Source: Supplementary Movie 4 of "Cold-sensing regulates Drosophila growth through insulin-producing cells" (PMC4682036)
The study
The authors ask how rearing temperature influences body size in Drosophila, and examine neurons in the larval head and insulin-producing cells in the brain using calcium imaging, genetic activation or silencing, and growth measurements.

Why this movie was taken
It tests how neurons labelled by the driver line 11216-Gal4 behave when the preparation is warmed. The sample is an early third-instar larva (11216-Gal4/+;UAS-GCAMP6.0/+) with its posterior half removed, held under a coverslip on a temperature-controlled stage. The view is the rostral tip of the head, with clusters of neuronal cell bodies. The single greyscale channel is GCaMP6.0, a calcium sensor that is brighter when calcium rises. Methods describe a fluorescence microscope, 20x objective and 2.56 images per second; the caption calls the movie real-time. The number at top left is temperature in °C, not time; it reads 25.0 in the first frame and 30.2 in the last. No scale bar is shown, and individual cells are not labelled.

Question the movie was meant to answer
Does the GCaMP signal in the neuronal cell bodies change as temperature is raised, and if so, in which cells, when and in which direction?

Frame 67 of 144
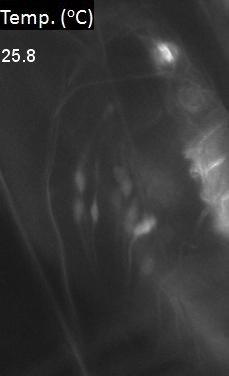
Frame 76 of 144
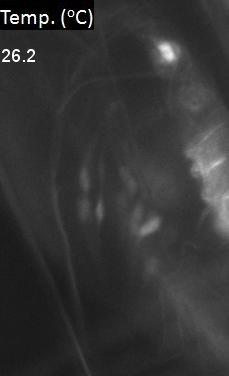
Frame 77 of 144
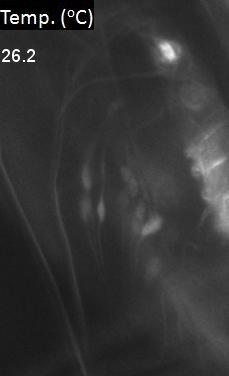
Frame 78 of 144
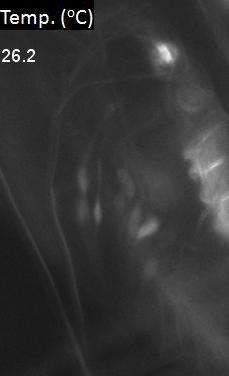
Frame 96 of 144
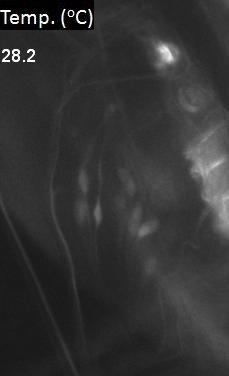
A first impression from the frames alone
The calcium fall is front-loaded: most of it comes in the first degree of warming, before the steepest part of the ramp. Frames: the soma peaks near frame 58 at 25.3 °C, is clearly dimmer by frames 76-82 at 26.2 °C, and changes less while the reading climbs faster (27.0 to 28.2 °C, then 28.9 to 30.2 °C). A cell that simply tracked temperature or its rate of change should have lost most when warming was fastest. Inference: the neuron may have a narrow working range just above 25 °C and then reach its floor. That would suit a detector of deviation from rearing temperature. Alternatives are sensor floor or background light compressing the later part, focal drift, or a display that lags the tissue.

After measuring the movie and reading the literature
Cell's calcium fall begins before fastest warming
One bright cell or pair of overlapping cells in one fly larva's head loses about half its calcium signal within roughly the first degree after its peak, but part of that peak had risen before real warming and one ramp cannot show that warming caused the fall.

The cause cannot be settled here: the paper's movies hold one warming ramp from 25 °C with this driver, and no second rate, second holding temperature, constant-25 °C recording or reference marker.

What is seen is narrower than the first reader's statement. In one soma of one larva, calcium signal falls 67% from frame 56. Half the fall is over at 26.4 °C, before the fastest warming at frames 85-95, but only 40% is over at 26.2 °C. The rate of loss relative to the signal left is not lower during the steepest interval (5.0, 7.1, then 6.2 %/s). The late slowing is therefore at least partly a floor.

The soma is not uniform. Its distal half doubles before frame 58, nearly all at 25.0-25.3 °C, then falls; its proximal half declines. They are anticorrelated before frame 60 and fall together afterwards. Two neurons are a fair inference, but three components fit better still.

Does warming drive the fall? Extrapolating each source's pre-warming trend, 3 of 8 main-cluster sources drop clearly below it by frame 75, 4 of 8 do not and one depends on the fit; 0 of 3 left somata do. That speaks for some effect around warming onset in a minority, and against my first reading that the proximal half merely runs down. But two of the three had risen or bumped beforehand, so the end of a spontaneous transient would look the same. Three other sources lost most of their signal by frame 49.

In Movie 3, 10 of 11 regions fall around rewarming from 20.5 °C, 9 of them to half by 22.6 °C, so early falls are not confined to just above 25 °C. These regions are not matched to this soma. Two DOG-like regions fall before the reading moves, so lag or spontaneous decline is possible there, and two lower-right regions finish only near 24.4 °C. IPCs barely change on warming.

The paper reports no response and plots three cells ending near -12%. The left somata match; the six main-cluster sources measured in the same raw way end at -21 to -44%. Cool cells that fall on warming are already published, including rapidly after a cool hold.

I give about even odds to activity ending by itself, about 35% to ordinary warming shut-off, and 7% to a range set just above 25 °C.

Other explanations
1. Ordinary warming shut-off of cool-responsive cells, no 25 °C set point: about 35%. For: 3 of 8 sources break below trend near warming onset; 10 of 11 Movie 3 regions fall after rewarming or around it; published DOCCs drop on warming. Against: 4 of 8 sources do not break and pairA is fit-dependent; the rise precedes warming; Movie 3 DOG-like cells start to fall before the reading moves; cells are not identified.
2. Narrow range just above 25 °C or detector of deviation from rearing temperature: about 7%. For: half the fall by 26.4 °C; about 26 °C is cited as B-type activation on cooling. Against: 9 of 10 falling regions in Movie 3 reach half by 22.6 °C, well below 25, though none is matched to this soma. Direct test missing.
3. Focus, motion or bleaching as the main cause: about 8%. For: 3-px shifts change readings by up to about a third; tissue background falls 60 to 48; pairA, C and right fit exponentials of 15-21 s. Against: left somata stay nearly level, and bleaching cannot make the distal rise.
4. Readout lag: compatible with all the above and not excluded. Movie 3 labels update every 10-25 frames and DOG-like cells move first. Lag of seconds would shift the fall relative to the ramp and weaken 'before the steepest part'.

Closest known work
Nearest: PMC8055001 (opened, passages): identified DOCCs at 72 h fall on warming within about 14-26 °C and drop quickly to pre-stimulus level on warming after a cool hold. Left as new: only an unidentified 11216-Gal4 source falling on a ramp from 25 °C, 1 soma, cause untested.
PMC4851551 (opened, passages): DOCC GCaMP6m falls on warming, about 14-20 °C.
PMC11459462 (opened, passages): cites Klein et al. 2015 for A- and B-type activation near 32 and 26 °C on cooling from 33.
PMC9701816 (opened, passages): measures DOCC deactivation time from warming onset.
PMC10641456 (opened, passages): DOG cool-cell sensitivity.
PMC4682036 (source, opened): same movie, reports no response.
PMC4299240 (Klein 2015): not available.

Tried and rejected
Phase correlation failed in software and was replaced by template matching. Movie 3 registration hit its limit and was redone. Two registrations of the main movie differ by a median 0.8 and at most 3.1 px. Dropped: the claim that the proximal half simply runs down from the first frame (only 24% of its fall by frame 49; acceleration later). Dropped: Movie 3 DOG-like cells as clean evidence for warming onset, since they lose 41-47% before the reading rises. Time versus temperature could not be decided.

